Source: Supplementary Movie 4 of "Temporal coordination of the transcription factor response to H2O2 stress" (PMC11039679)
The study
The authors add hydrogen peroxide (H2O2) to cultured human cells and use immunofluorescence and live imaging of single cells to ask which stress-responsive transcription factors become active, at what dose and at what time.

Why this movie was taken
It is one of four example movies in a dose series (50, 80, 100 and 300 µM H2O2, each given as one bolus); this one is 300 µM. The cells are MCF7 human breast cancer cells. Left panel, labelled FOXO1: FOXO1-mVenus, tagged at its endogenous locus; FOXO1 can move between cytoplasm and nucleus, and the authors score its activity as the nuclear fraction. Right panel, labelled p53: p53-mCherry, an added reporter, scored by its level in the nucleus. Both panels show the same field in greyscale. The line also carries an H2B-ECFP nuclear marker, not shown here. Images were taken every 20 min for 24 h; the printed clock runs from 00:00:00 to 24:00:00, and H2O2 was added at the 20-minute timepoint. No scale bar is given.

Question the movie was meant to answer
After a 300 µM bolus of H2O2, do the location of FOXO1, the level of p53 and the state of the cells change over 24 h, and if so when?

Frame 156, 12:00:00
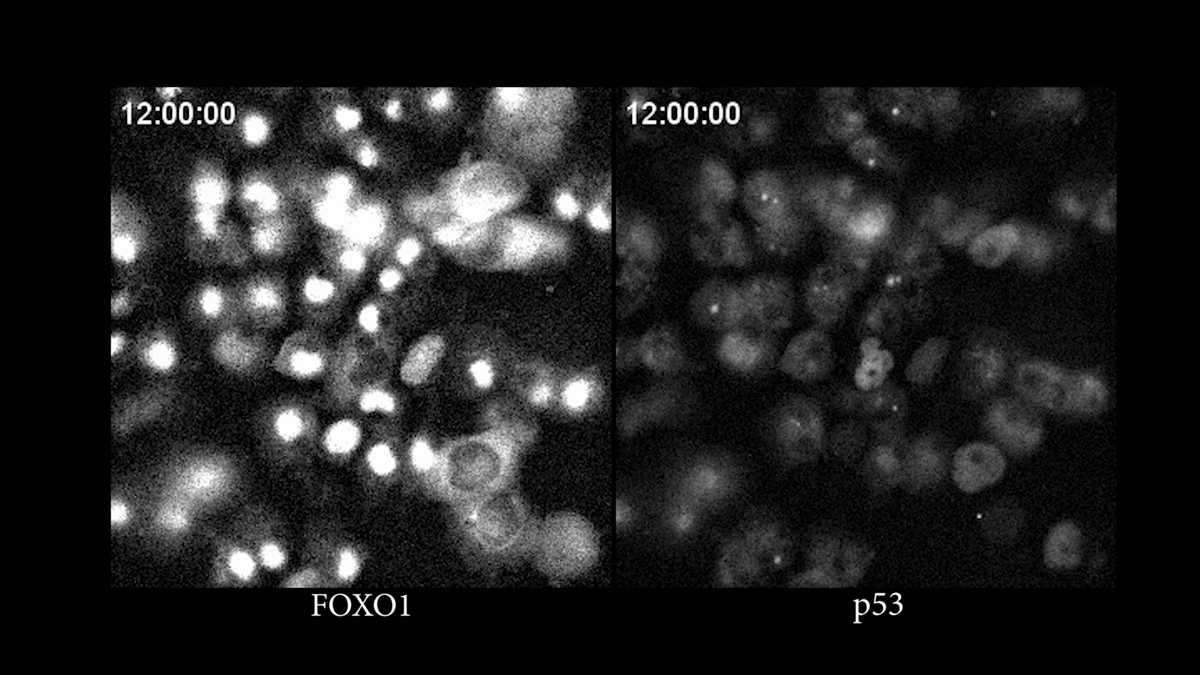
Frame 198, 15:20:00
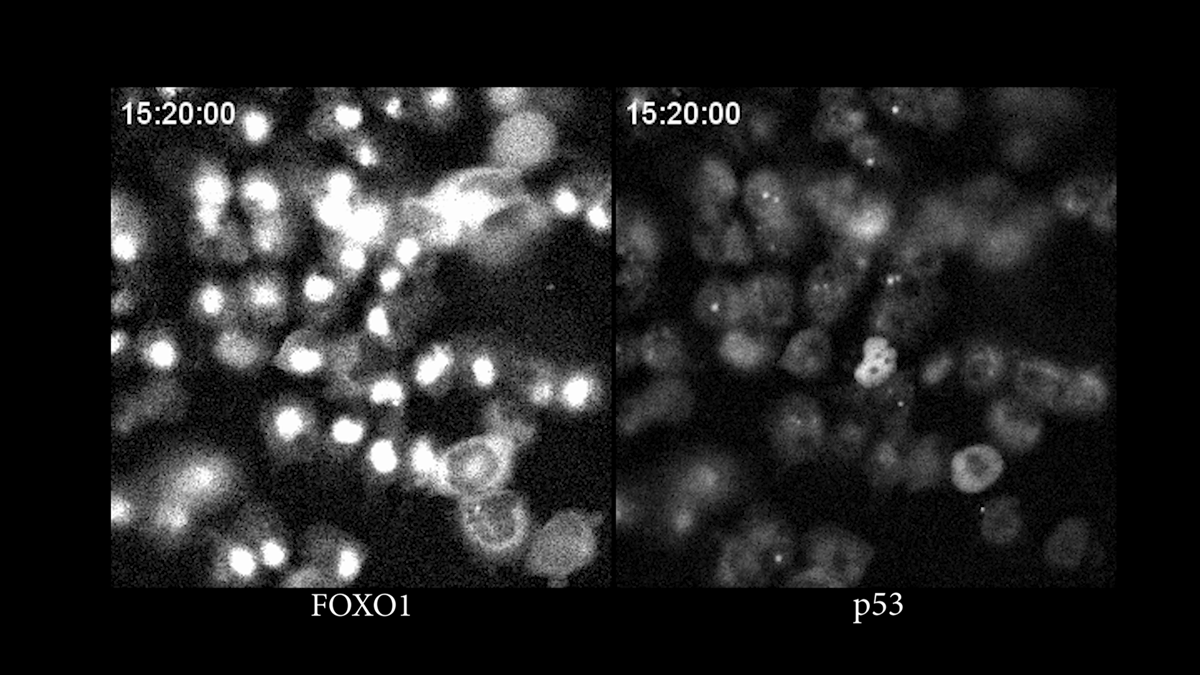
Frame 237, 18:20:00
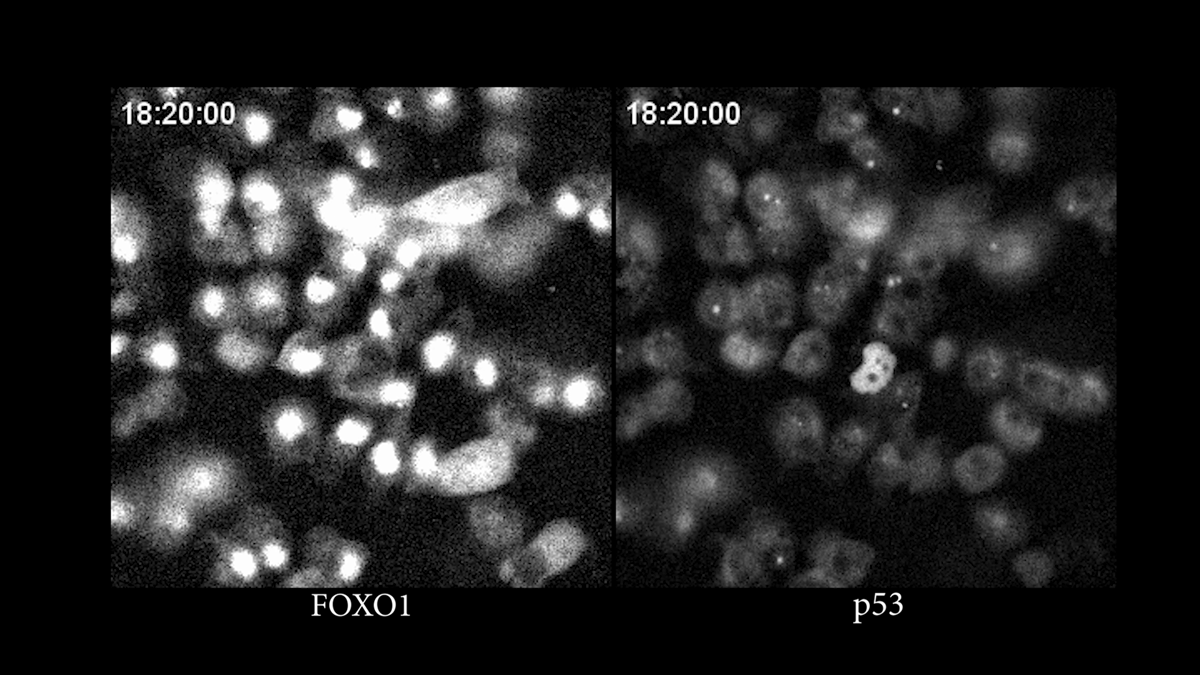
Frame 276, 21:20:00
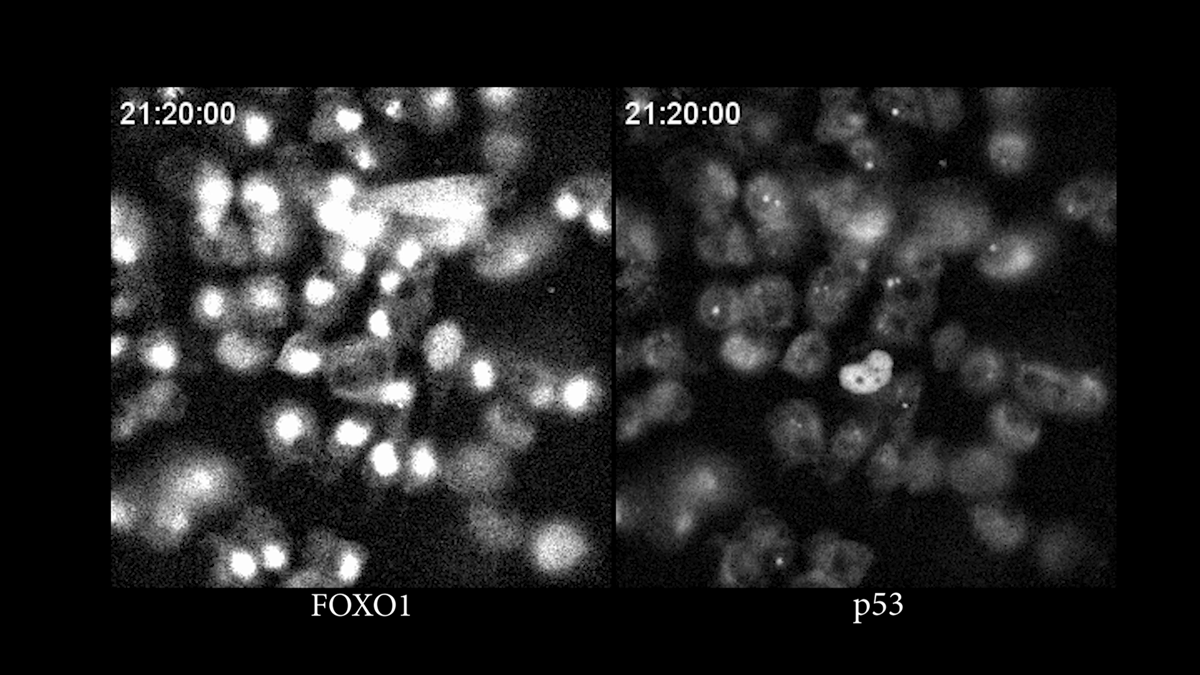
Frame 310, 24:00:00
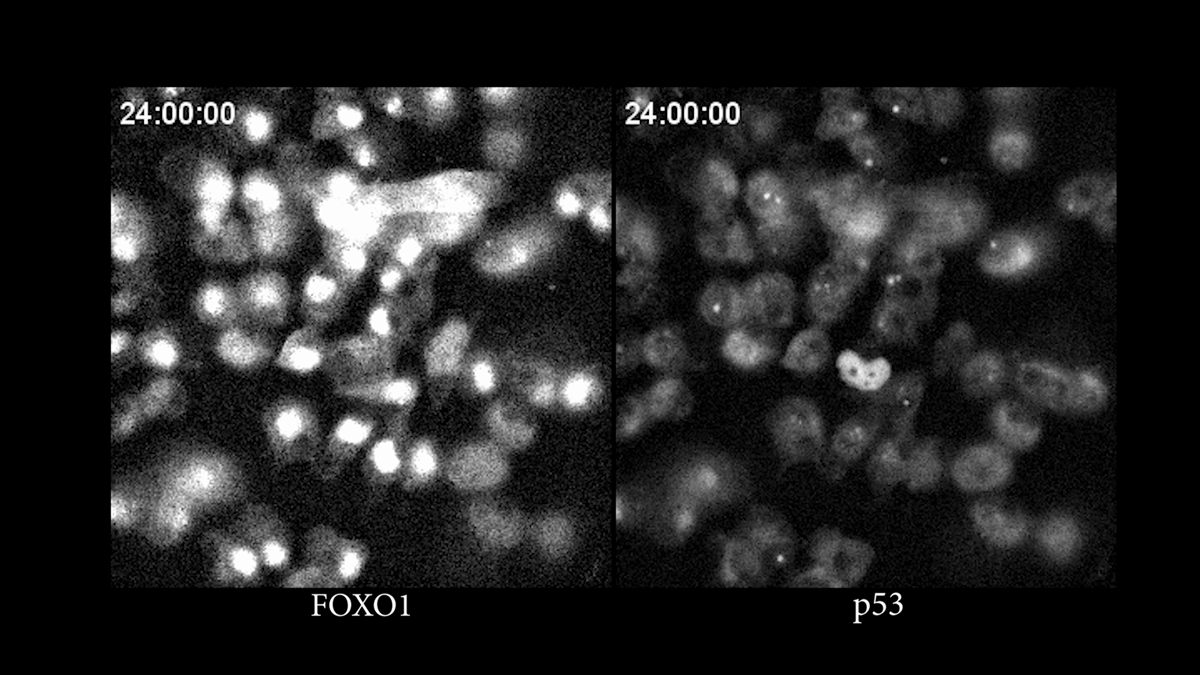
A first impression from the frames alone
A collapsed nucleus later re-expands, tilts and is joined by a faint process. Seen: this FOXO1-locked nucleus shrinks after 13:00 to a compact bright body, rounds and shifts by 18:20 to 19:00, then enlarges, dims and becomes elongated and tilted by 22:20 to 24:00, with a faint process below it from about 20:20. Most other collapsed nuclei stay fixed. Inference: collapse may be reversible, or this was a living cell contracting around its nucleus, with FOXO1 later spreading into cytoplasm. Passive swelling of a corpse is the main alternative.

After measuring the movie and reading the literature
A shrunken, peroxide-treated cell moves and spreads again
In a dish where strong peroxide kills almost every cell, one cell whose nucleus had suddenly shrunk later moved and showed faint processes on alternate sides; the body that then looked like a swelling nucleus was probably the whole small cell with FOXO1 spread through it, though whether it was alive was not tested.

First, the limits. This is one cell in one movie, and the tests that would show life or identify the nucleus (death dye, membrane marker, H2B) cannot be run on it.

Most cells here follow one course after 300 µM peroxide: FOXO1 enters the nucleus, which shrinks to a bright, fixed dot. The chosen cell departs from it. Its oval nucleus kept most of its size until 13:00. Then p53 area fell from 1089 to about 565 px by 15:00 while p53 brightness rose and its integral hardly changed: the same material in a smaller footprint. FOXO1 is saturated in this period and its size should not be trusted.

The body then travelled up to 40 px; it is the only one of 33 fully followed compact bodies to pass 20 px (5 of 38 were lost). A faint process stood above it at 18:20-19:20, and another below from 20:40. From 20:40 it enlarged, dimmed and elongated. Drift and field-wide focus are excluded. Size gain alone is weak evidence: at a fixed threshold of 150 it is 1.18-fold, and two stationary bodies gained 1.4-fold.

The title says a collapsed nucleus re-expands. I read it differently. With the same two regions measured throughout, the lower-to-upper fold in FOXO1/p53 was 0.78-0.98 at all 12 times sampled before collapse, and 1.66-1.82 at 23:00-24:00, with nothing saturated. By then p53 is about twice as bright at the upper pole while FOXO1 is nearly even; a neighbour's halo does not explain this. The simplest inference is that the late oval is the whole small cell, nucleus at one end, FOXO1 spread into cytoplasm. Against that, at 20:40-22:40 the fold was only 1.17-1.37 and p53 area grew too, so partial re-expansion of the nucleus remains possible (about 0.2).

Is it alive? Probably, but untested. The p53-bright neighbour stayed 20-42 px away and did not push it; yet rounded bodies are displaced at 100 µM, so a leaking, dragged corpse keeps about 0.2.

The paper reports 97% death and 6 survivors of 186 at this dose, and plots falling nuclear FOXO1 in dying cells on average, but not this event in what I read. Reversible shrinkage and condensation (anastasis) and interphase rounding with respreading are known. What remains new is one unmarked example. The H2B-ECFP channel, which the authors have, would settle the nuclear question.

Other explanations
1. True re-expansion of a compacted nucleus (first reader's lead reading): 0.2. For: both channels enlarge and dim together at 20:40-22:40 (FOXO1/p53 fold only 1.17-1.37; p53 area 1325-1636 px), near the early nuclear size. Against: by 23:00-24:00 p53 is about twofold brighter at one pole while FOXO1 differs 1.02-1.21-fold; one compartment's thickness would change both alike, as at all 12 pre-collapse points.
2. Dead or dying body passively swelling, leaking protein, and dragged: 0.2. For: FOXO1 and some p53 spread through the body; at 100 µM bright rounded bodies are displaced among neighbours; 97% of cells die at this dose; no death marker. Against: 1 of 33 moves this far; the p53-bright neighbour is 20-42 px away throughout; processes change side.
3. Focus or tilt of one object: 0.03. Widefield makes it possible and clipping inflates FOXO1. Against: no field-wide change and the channel ratio itself changes.
4. A second cell overlapping the late upper pole, or mitosis: 0.02. No division is seen and the body is continuous; overlap cannot be fully excluded without a membrane marker.

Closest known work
Nearest, opened: PMC6170572 (anastasis review): shrinkage and nuclear condensation reverse after the stimulus is removed, with caspase, mitochondrial and DNA markers. Same outward sequence; those markers and washout are absent here. What is left as new is only a single unmarked example after an H2O2 bolus, with FOXO1 and p53 separating inside the body.
PMC9942801 (opened): HeLa cells survive direct caspase activation, with transient shrinkage seen around division. Same transient shrinkage; different stimulus, with a caspase reporter.
PMC10165398 (opened): interphase cells round when adhesion weakens and can respread. Same geometry; enzyme detachment over minutes, no oxidative stress.
PMC11039679 (source, opened): same cells and movie; FOXO1 exit and death fractions, not this event.
PMC5655817, PMC10290709: search results only, not opened.

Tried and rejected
Automatic tracking merged the target with neighbours and the threshold-90 watershed jumped to another cell after 15:20; those numbers are discarded and hand-guided positions used. Other bodies that enlarge, (234,350) and (407,252) by 1.4-fold at fixed threshold, and (298,356), (381,395), (262,198), were viewed: they brighten, blur or gain haze largely in place. The p53-area screen across movies missed the target; its two hits, main (1106,218) and 100 µM (723,570), were not convincing. Fixed-threshold size gain was tested as a discriminator and failed. p53 half-max area after 20:40 jumps 715 to 1360 px in 20 min as the contour takes in the dim body, so it is not decisive either way. Pushing by the p53-bright left neighbour was tested and rejected.

